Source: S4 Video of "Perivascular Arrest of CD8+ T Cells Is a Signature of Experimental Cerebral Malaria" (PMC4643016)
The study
The authors infect C57BL/6 mice with Plasmodium berghei ANKA, which causes experimental cerebral malaria, or P. berghei NK65, which does not, and use two-photon microscopy in living, anaesthetised mice to study T cells in the brain.

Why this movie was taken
It is one of the examples from P. berghei ANKA infection, filmed in the meninges through thinned skull on day 7 after infection, for comparison with NK65 infection. The mouse is hCD2-DsRed, so T cells are red. Blood vessels are cyan, labelled by intravenously injected Qtracker non-targeted quantum dots. Red blood cells carrying GFP-expressing parasites are green. Single panel; each frame is a maximum intensity projection of a volume about 283 x 283 x 30 µm, with 2 µm Z steps. The printed clock runs from 00m 00s to 17m 58s. Scale bar 50 µm.

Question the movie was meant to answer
Where are the T cells relative to the blood vessels, and how, if at all, do they move over the recording?

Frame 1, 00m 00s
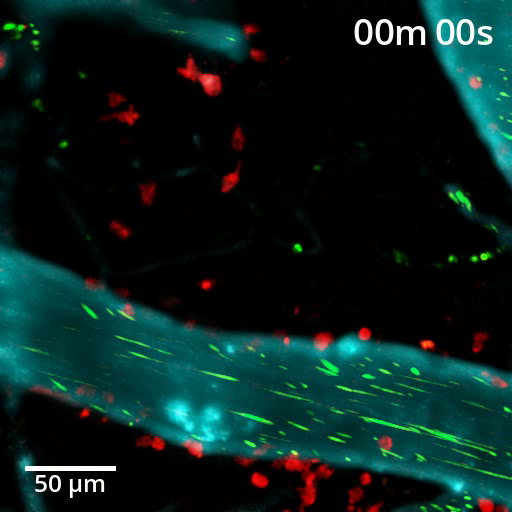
The meninges carry large vessels and fine capillaries that normally hold plasma inside an endothelial barrier and admit few T cells. In P. berghei ANKA infection, T cells, especially CD8+ cells, are known to be required for cerebral malaria. This recording asks where they sit relative to the vessels, and whether they stay put, crawl or leave.

On day 7, T cells have already accumulated here. Many DsRed+ cells line both edges of the broad vessel, about 60 µm across and probably a venule, and a dense group lies just beyond its wall. Others are scattered well away from large vessels; several are elongated or have protrusions, a shape typical of crawling cells, whereas many at the vessel wall are rounder. Cells overlapping the vessel could be adhering inside the lumen or lying above or below it, because depth is projected.

Blood is still flowing: parasitised red cells in the big vessel are drawn into streaks along its axis as they move during the scan. Those in or near the faint small vessels look compact, so they may be slow or arrested. Quantum dots remain largely within vessels, without obvious widespread leakage. Brighter quantum-dot patches at the wall may be label taken up by phagocytes. Motility cannot be judged yet.

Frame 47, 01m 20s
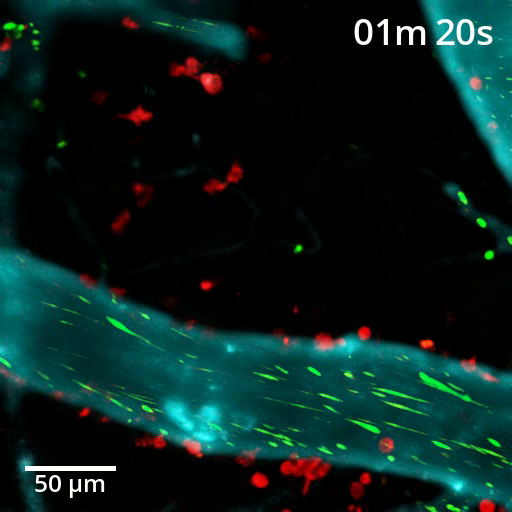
The T cells are split between motile cells in the tissue and near-stationary cells at the vessel wall. Several extravascular T cells change shape and crawl: one beside the large vessel travels about 14 µm to reach its wall, roughly 10 µm/min, and two elongated cells between the vessels draw close together. Such speeds fit actin-driven amoeboid crawling, although the guidance cue is unknown. The dense group beyond the wall also rearranges.

Many rounder cells along the wall barely shift. One overlying the lumen holds its place while parasitised red cells stream past, so it is not carried by flow; it could be firmly adherent, probably through integrins, or lie outside the vessel.

The earlier suggestion of arrest in small vessels needs refining: parasitised cells in the branch near the second large vessel come and go, so that branch is perfused, whereas several in the fine capillaries stay put, consistent with local arrest. Quantum dots still show no obvious new leakage.

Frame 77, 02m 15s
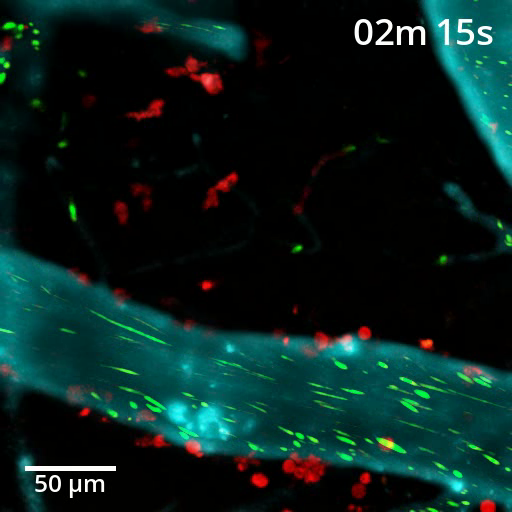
T cells are also passing through the fine vessels. By 02m 15s a thin DsRed+ profile about 45 µm long follows the curved capillary between the two large vessels, with a parasitised red cell at one end. It was absent at 02m 01s and traces the path other parasitised cells had just taken, so it is probably a circulating T cell squeezing along the lumen. Its length may include smearing as it moved between Z steps.

That capillary is therefore perfused, as is another across the tissue, although a few parasitised cells still hold position, so arrest is patchy.

Most T cells at the large vessel's wall stay put, but faint rounded ones newly overlie the lumen near its edges, suggesting capture or crawling inside. One overlying the second large vessel is gone by 01m 47s, possibly released into flow. The anchored cell overlapping a parasitised cell at 02m 15s need not have engulfed it; one may simply be passing above or below.

In the tissue, T cells keep reshaping; the star-shaped one elongates and shifts only a few micrometres.

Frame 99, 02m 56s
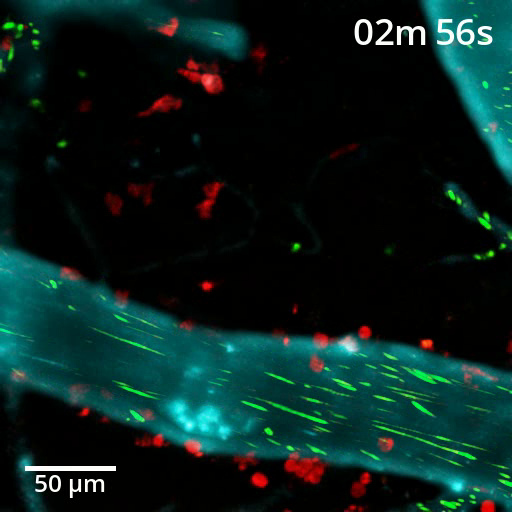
The T cells at the vessels include crawlers as well as anchored cells. One rounded DsRed+ cell moves about 7 µm from the large vessel's edge to overlie its lumen, and another moves steadily about 11 µm along the smaller vessel, at roughly 11-16 µm/min. The first travels mainly across the streaming parasitised cells, so flow is not simply dragging it; it is probably crawling on endothelium, although projection cannot exclude the outer surface. Most wall cells stay anchored. One stays put after its overlapping parasitised cell has gone by 02m 29s, favouring chance overlap over engulfment.

The capillary T cell now spans only about 16 µm and has barely moved since 02m 29s. It probably stalled after moving along the lumen, its earlier length partly smear; whether it blocks flow is unclear.

In the tissue, a cell advances about 8 µm with a broad front and narrow tail, typical of polarised amoeboid migration.

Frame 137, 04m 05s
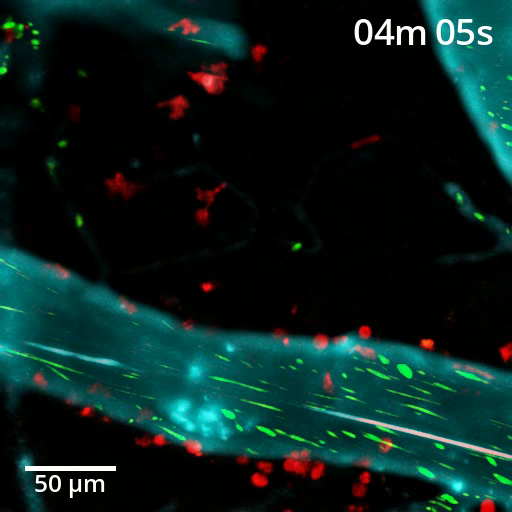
The T cells at the vessels keep crawling at roughly 8-11 µm/min. The one overlying the big lumen moves another 12 µm across the streaming parasitised cells and becomes teardrop-shaped, strengthening the case for active crawling. Another emerges from the quantum-dot-rich patch at the wall and elongates along the edge; the two signals separate, suggesting that a T cell had overlapped a label-laden structure, probably a phagocyte. Neighbouring round cells stay anchored.

The capillary T cell has advanced about 13 µm without changing length much, so my earlier suggestion that it had stalled was premature. Its slow progress suggests crawling or squeezing rather than free flow. Parasitised cells appear in another capillary, while one at a bend stays put, so perfusion remains patchy.

In the tissue, two T cells converge until their outlines merge, and the star-shaped one extends a thin process.

By 04m 05s a streak with both DsRed and quantum-dot signal crosses the lumen, probably a fast circulating label-bearing cell or aggregate; spectral bleed-through means it need not be a T cell.

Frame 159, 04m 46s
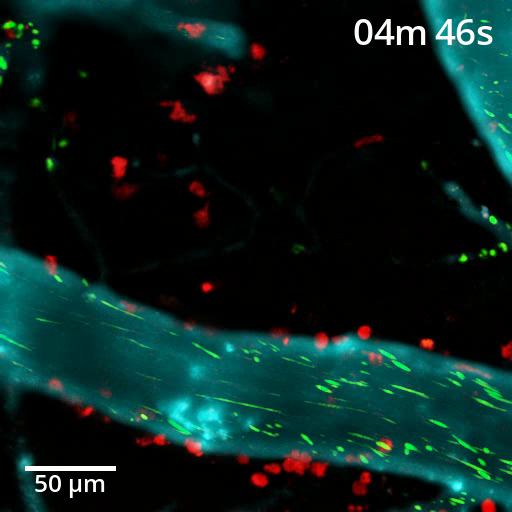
The motile T cells keep crawling while their anchored neighbours hold. The lumen-overlying T cell moves about another 10 µm across the flow (roughly 15 µm/min) and fades as it goes. Gradual fading fits crawling along the deep vessel wall until it leaves the imaged depth better than sudden release into flow. The T cell that left the label-rich patch advances about 6 µm into the lumen's outline and rounds up; another, on the opposite wall, moves about 8 µm along it. The adherent cell near that wall stays put as parasitised cells pass.

In the tissue, one irregular T cell profile resolves into a bright body moving about 10 µm away and a dimmer one left behind, probably two overlapping cells separating. Two touching T cells also part as a thin process retracts, so that contact was brief.

The capillary T cell advances only 2-3 µm, suggesting stop-and-go movement. Parasitised cells pass through one capillary, queue in another, and the one held at the bend fades by 04m 46s, possibly dislodged. The doubly labelled streak was gone by 04m 19s, confirming a transient passage.

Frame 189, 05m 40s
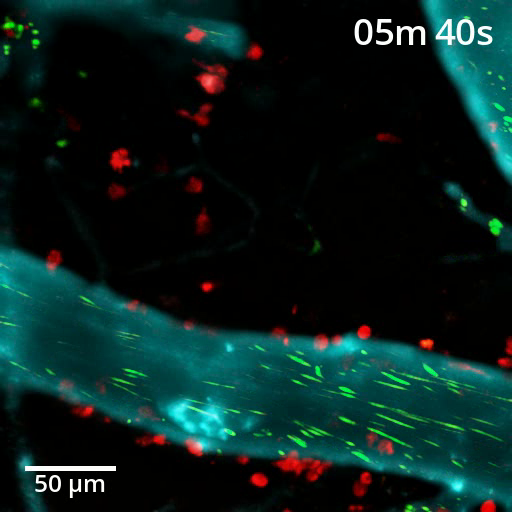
T cells keep crawling on or against the large vessel while parasitised cells stream past. One near the wall moves roughly 10 µm between 05m 00s and 05m 40s, about 14 µm/min, obliquely across the flow, until it lies beside the anchored T cell. That neighbour holds its place, so any contact has neither dislodged nor mobilised it. The earlier cross-flow crawler has dimmed almost to nothing, but a faint profile at 05m 40s lies about 10 µm farther along its old course, so it probably kept crawling near the edge of the imaged depth instead of letting go. The T cell that recently entered the lumen's outline also fades with little lateral movement, probably for the same reason, though detachment is possible.

The capillary T cell barely moves until 05m 14s, then advances about 10 µm by 05m 40s, supporting stop-and-go passage.

The parasitised-cell queue in another capillary persists until 05m 27s, then clears by 05m 40s, leaving faint plasma label. This blockage was therefore transient, although other parasitised cells still hold position.

In the tissue, one irregular T cell moves about 11 µm while reshaping; others mainly remodel their outlines.

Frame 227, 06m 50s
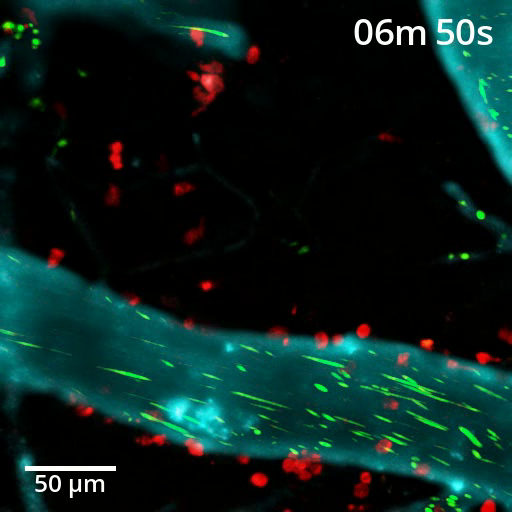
A T cell probably rolls along the large vessel and is captured, while others keep patrolling it. At 06m 22s a DsRed+ streak about 25 µm long lies along the wall beside the dense group; by 06m 36s it is mostly gone, and a round T cell sits at the same wall roughly 45 µm farther along, where none had been. It is still there at 06m 50s. One cell carried along and then caught by adhesion would explain both, though two cells could too.

The T cell that had come alongside the anchored one leaves and crawls about 22 µm toward the vessel's midline by 06m 50s, nearly 19 µm/min, across the streaming parasitised cells. It dims, then brightens, probably as it changes depth on the curved wall. The anchored cell stays within about 3 µm of its place, so the pairing was passing contact rather than joint arrest.

Another T cell moves about 12 µm along the vessel's outer edge, while the elongated cell at that wall draws in to a compact body with a tail, as if retracting.

The capillary T cell pauses for the whole interval, while parasitised cells enter a neighbouring fine vessel. In the tissue, one irregular T cell moves up to a larger DsRed+ cell until their outlines merge; overlap in projection does not prove contact.

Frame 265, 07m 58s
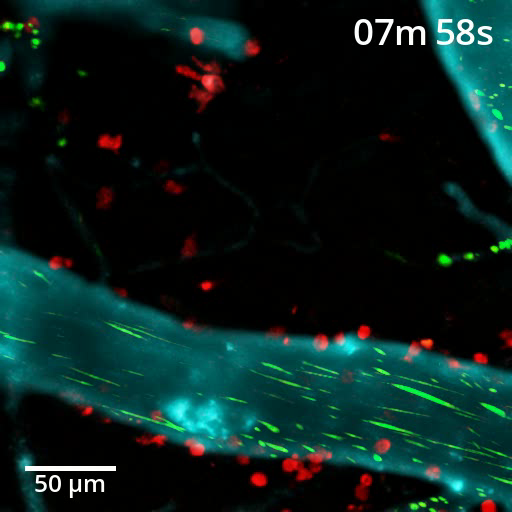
T cells are now probably rolling along both walls of the large vessel, which supports recruitment from the blood. At 07m 31s three rounded DsRed+ profiles spread over about 55 µm appear along one wall, and are gone one volume later. At 07m 45s a row of four spans roughly 60 µm at the other wall, leading up to a T cell already resting beside the quantum-dot-rich patch; by 07m 58s the row has gone. One rolling T cell caught in successive Z steps, moving at about 15 µm/s, would produce the second row, though several passing cells could too. New cells then appear at the wall downstream, near the dense group, possibly just captured.

Other T cells crawl much more slowly. One near the opposite wall moves about 6 µm and stretches toward an anchored cell, so that by 07m 58s about a quarter of its profile lies beyond the plasma outline that had contained all of it. The midline crawler fades out, through depth change or detachment. The adherent cell near the dense group holds against the stream.

The capillary T cell remains paused. Parasitised cells queue in a branch beside the other large vessel, while others still pass through a fine capillary. In the tissue, T cells shift about 5-8 µm, and the star-shaped one extends new processes without moving its body.

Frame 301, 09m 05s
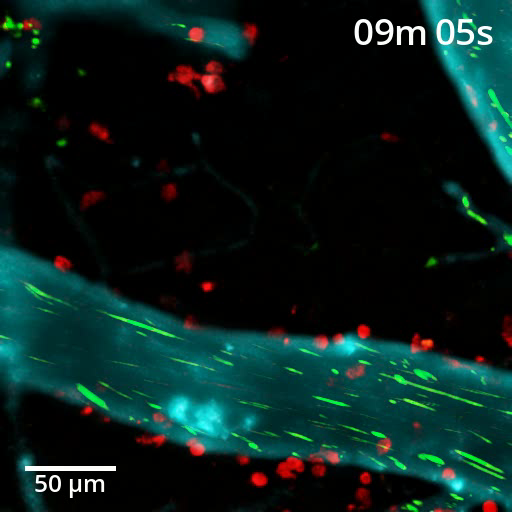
A T cell is now straddling the wall of the large vessel, the best candidate so far for one leaving the blood. It lay wholly within the plasma outline earlier; from 08m 24s it is drawn out across the edge, beside an anchored neighbour, and by 09m 05s about two thirds of it is outside. A T cell squeezing between endothelial cells would look like this, but so would one crawling over the outside of the vessel, since depth is projected.

A small T cell in the lumen's outline crawls about 17 µm between 07m 58s and 09m 05s, some 15 µm/min, at first roughly along the flow axis and then turning across it, so it is not simply drifting. Thin DsRed+ streaks cross the big lumen only at 08m 24s, as expected of T cells carried in the flow. Most cells at the wall barely shift, and the anchored one near the dense group holds while parasitised cells pass over or under it. A cell farther along that wall crawls about 9 µm.

In the tissue, T cells advance about 7-9 µm. The "star-shaped cell" now resolves into two or three rounded bodies, so it was probably a cluster of T cells rather than one cell extending processes.

The capillary T cell stays paused. The parasitised-cell queue largely clears by 08m 38s, another transient blockage, and parasitised cells cross a fine capillary at 08m 51s.

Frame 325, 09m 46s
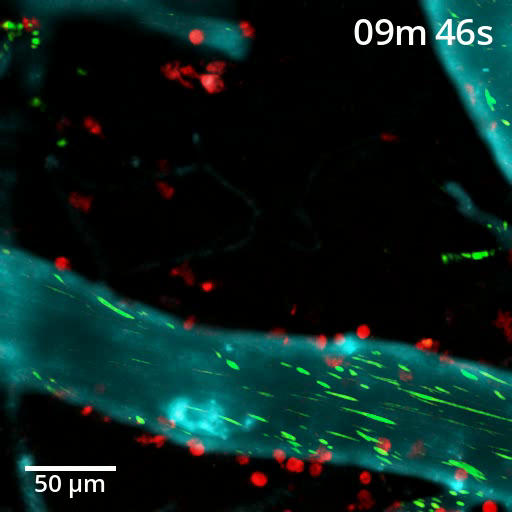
Two T cells overlying the large vessel crawl at about 20 µm/min, among the fastest movements so far. One covers about 14 µm toward the near wall, obliquely against the direction in which the rolling cells travelled. The other, the small cell that had turned across the flow, moves a similar distance almost straight across the parasitised stream toward the opposite wall. Neither course is what flow alone would give, so both are probably crawling on endothelium, on an undetermined surface. A third, faint T cell appears by 09m 19s and then holds its place as parasitised cells pass, consistent with capture from blood or a shift in depth. The long-anchored T cell near the dense group stays put, while members of that group separate.

The T cell straddling the wall slips past its anchored neighbour: by 09m 46s part of its DsRed+ profile lies entirely outside the plasma outline on the neighbour's far side. Exit from the vessel is possible, but a path over the outer surface is not excluded.

In the tissue, several T cells move about 5-7 µm and the cluster extends a process, but the capillary T cell remains paused.

Parasitised cells clear from one arm of the side branch but line up over nearly 30 µm in the other by 09m 46s, while others briefly enter two fine capillaries. Perfusion is still intermittent.

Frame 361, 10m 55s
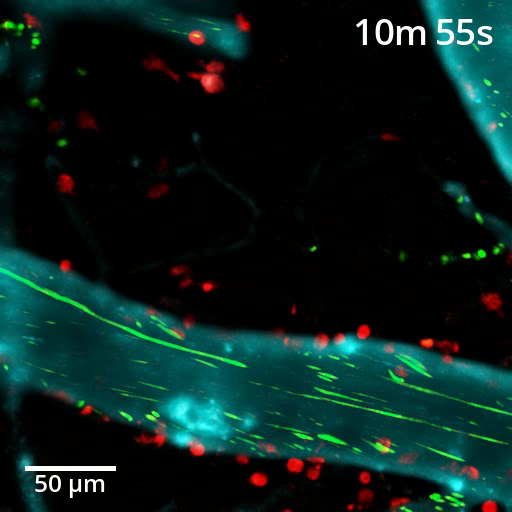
T cells in the tissue are crawling while most neighbours at the vessels stay anchored. Two extravascular T cells well apart from each other move about 13-14 µm by 10m 55s, near 12 µm/min, and one rounds up at the end. In the cluster, one T cell stretches and pulls away, opening a gap and confirming that these were separate cells in temporary contact.

At the large vessel, the T cell approaching the near wall meets the wall cells by 10m 13s but does not stop. By 10m 27s it has slipped past them, and it continues along the wall as a dimmer profile, about 24 µm in all by 10m 55s and against the direction in which the rolling cells travelled. That fits crawling on the vessel wall at roughly 20 µm/min, though the surface is uncertain. The T cell that had straddled the wall is now wholly outside the plasma outline and creeps away from its anchored neighbour along the outer edge. It has therefore moved from over the lumen to beyond it, as in extravasation, although a path over the outer surface would look the same. The smaller vessel's rounded T cell holds as parasitised cells stream past, and the capillary T cell remains paused.

The parasitised-cell queue breaks into separate beads as cells enter the other arm by 10m 13s. By 10m 27s, parasitised cells traverse a fine vessel meeting the large one, so it too is at least intermittently perfused.

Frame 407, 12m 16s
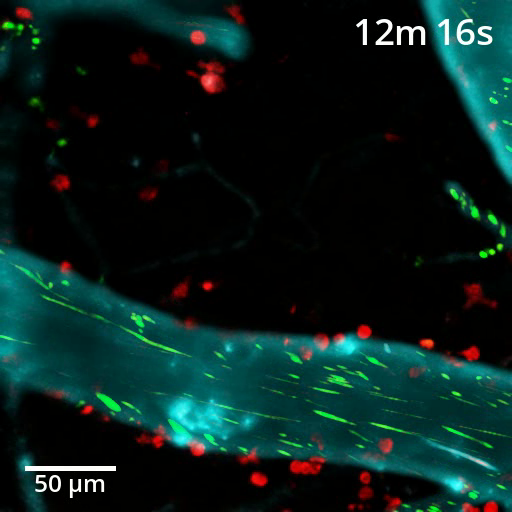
A T cell probably arrives from the blood, rolling along the large vessel and coming to rest at its wall. Small DsRed+ profiles trail along that wall at 11m 35s, a round T cell sits there at 11m 49s, and by 12m 02s there are two profiles about 20 µm apart, as expected of one rolling cell caught in different Z steps. By 12m 16s only one remains, rounded, near the anchored wall cells. Separate passing cells could give the same sequence.

Other T cells keep crawling while anchored neighbours hold. An extravascular T cell between the two large vessels moves about 10 µm over 80 s, branching its outline as it goes, as if extending competing protrusions before one wins. The T cell now outside the large vessel crawls about 14 µm along its outer edge and draws in from a flattened shape to a compact one; the round cell behind it does not move. One overlying the lumen dwells until about 11m 49s, then advances about 6 µm, so stop-and-go crawling is not confined to the capillary, whose T cell remains paused.

Parasitised cells nearly clear from the side branch by 12m 02s, then fill about 50 µm of it by 12m 16s. They arrive in trains, so a line of cells need not mean blockage. Cells in small vessels elsewhere remain fixed.

Streaks strong in quantum dots, in both vessels, suggest circulating label-laden leukocytes.

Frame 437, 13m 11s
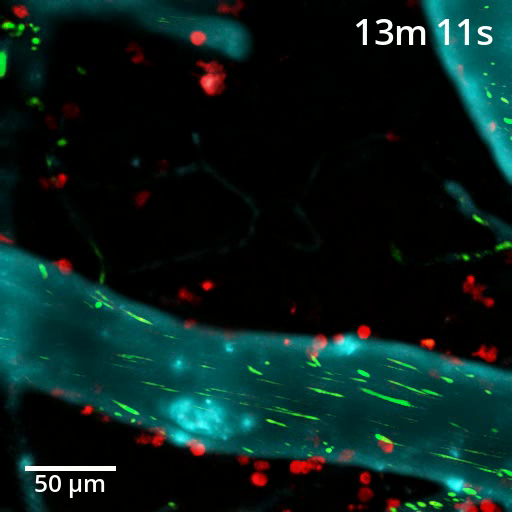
T cells over the large vessel crawl in opposite directions along its axis, so blood flow cannot be carrying both. A faint one near the dense group travels steadily about 14 µm in 55 s (roughly 15 µm/min), leaving behind the anchored T cell, which holds even as a parasitised cell overlaps it. This is the T cell that had earlier crossed the stream; it now heads against the direction in which the rolling cells travelled. The one near the opposite wall lingers, then moves most of its roughly 10 µm the other way by 13m 11s while fading. If the first is inside the lumen it is crawling upstream, which would require active integrin-based adhesion; projection still allows the outer surface.

At the outer edge, a T cell advances about 8 µm, leaving its round neighbour behind. In the tissue, the branched T cell stretches to about 20 µm with a narrowed middle; it could be one elongating cell or two overlapping ones. The capillary T cell remains paused.

The side branch's train of parasitised cells disperses, and others enter the adjoining capillary, confirming passage rather than lasting blockage.

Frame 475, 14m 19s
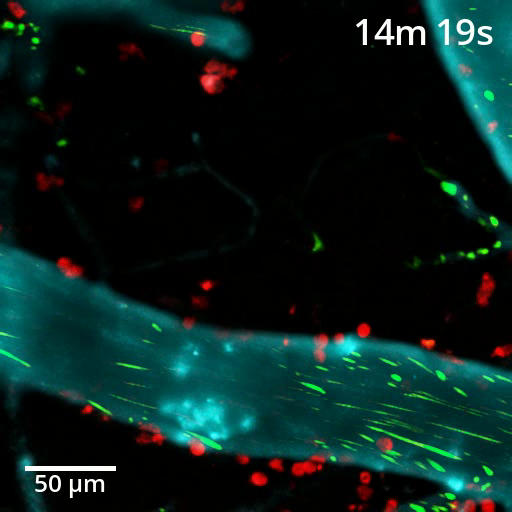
The T cells keep remodelling and crawling outside the lumen while anchored ones hold. The stretched extravascular T cell between the large vessels forks, then draws into a compact rod by 14m 19s, favouring one cell changing polarity over two overlapping ones. At the outer edge, a T cell creeps another 8 µm or so, trailing a thin tail on the way; a member of the dense group shifts about 8 µm toward its neighbours. The two opposing crawlers fare differently. The one heading with the flow fades from the lumen's outline. The upstream crawler reaches the wall beside the dense group by 13m 25s; a DsRed+ profile is drawn out along that wall until 13m 51s, perhaps this cell spreading or overlapping a neighbour, and a compact cell is left there at 14m 19s. It has therefore probably stopped near other T cells. The anchored cell near the dense group withstands the stream throughout.

Parasitised cells now appear on both sides of the paused capillary T cell: in the loop from 13m 51s, and in the stretch leading from the side branch by 14m 19s. It is therefore probably not isolating that capillary, although cells could enter each segment through other branches.

The quantum-dot patches subtly change outline, supporting living label-laden phagocytes over inert deposits.

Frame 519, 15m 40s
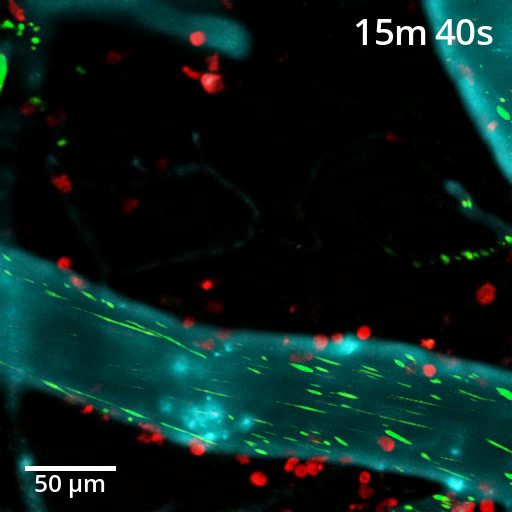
A T cell crawling on the large vessel probably lets go, rolls downstream and re-adheres, the clearest sign yet that some crawlers are inside the lumen. It creeps about 9 µm along the vessel until 14m 45s, when extra DsRed+ profiles lie ahead of it. By 15m 00s it is gone, and a bright round T cell sits about 45 µm farther along, in the same lane. It then slows from about 5 µm to 2 µm per volume as parasitised cells pass. An average near 3 µm/s far exceeds crawling, so flow probably carried it while weak bonds held it to the endothelium; release of one cell and capture of another remains possible.

A larger, dimmer T cell crawls about 9 µm toward the wall, while the anchored one still holds.

In the tissue, the rod-shaped T cell rounds up with little displacement, one of the cluster stretches out, and others move 7-10 µm. The capillary T cell stays paused. Parasitised cells largely leave one side-branch arm but refill the other, so perfusion stays intermittent.

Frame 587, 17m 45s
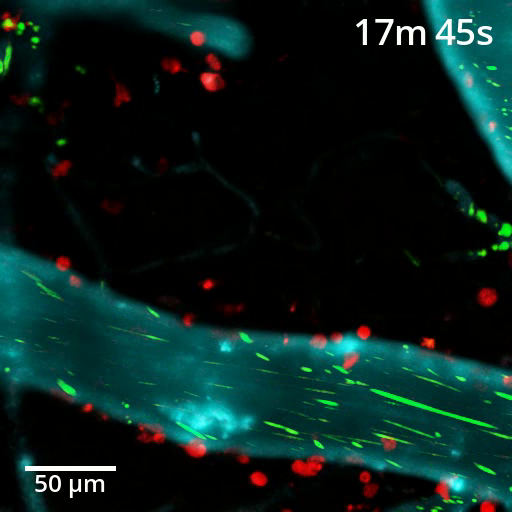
The T cell that probably rolled along the large vessel does so again, then slows to a crawl, strengthening the case that it is inside the lumen. It pauses until 15m 54s, shifts about 8 µm by 16m 22s, jumps roughly 24 µm farther along the same lane by 16m 36s (near 2 µm/s), then drops to about 8 µm/min. Weak bonds probably gave way to flow before firmer ones formed. The larger, dimmer T cell crawls nearly 30 µm to the label-rich patch at the wall and nearly stops there, so the patch may offer a contact site. The anchored cell still holds.

In the tissue beside the smaller vessel, two T cells settle on parasite GFP spots that have not moved since the start: one lies against a spot throughout the interval, and another overlaps a different group from about 16m 36s. They may be engaging parasite material held by other cells, but overlap in projection does not prove contact. Elsewhere one T cell travels about 20 µm and elongates, and another leaves the cluster.

The capillary T cell, paused since about 05m 40s, dims to a trace by 17m 45s, so it probably moved on or changed depth; its arrest was long but perhaps not permanent. A label-laden spot over the lumen disappears by 17m 03s, fitting a mobile phagocyte or detachment.

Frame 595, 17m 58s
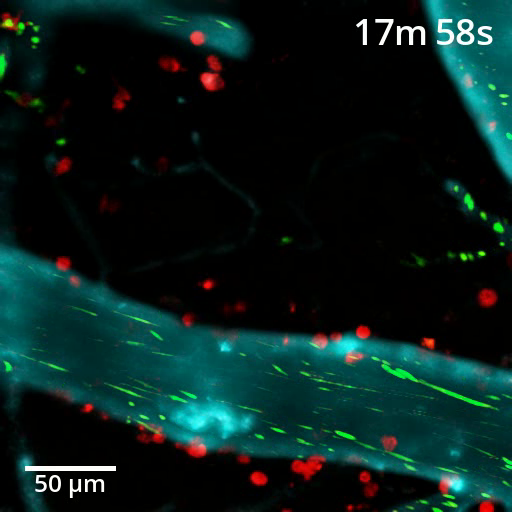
T cells end the recording as they began, most of them held at vessel walls and a minority crawling. The larger, dimmer T cell that had just reached the label-rich patch shifts only about 2 µm in 13 s but swings from an oblique, elongated shape to a flattened one against the wall. It has therefore slowed without rounding up, and may be probing that site. A T cell overlying the lumen near the opposite wall holds while parasitised cells stream past, and most wall cells hold too. In the tissue, several T cells remodel their outlines with little net movement, and the two beside the fixed parasite spots stay with them.

Parasitised cells fill the side branch's lower arm and one appears in the fine capillaries between the large vessels, so perfusion remains intermittent, not lost.

Overall, T cells lie both at vessels and in the tissue, and at least a dozen have kept the same place for 18 minutes; others crawl at roughly 8-20 µm/min, and at least one probably rolled inside the lumen. One passed from over the lumen to outside it, but without depth this is only a candidate for wall crossing. No fatal obstruction was seen.

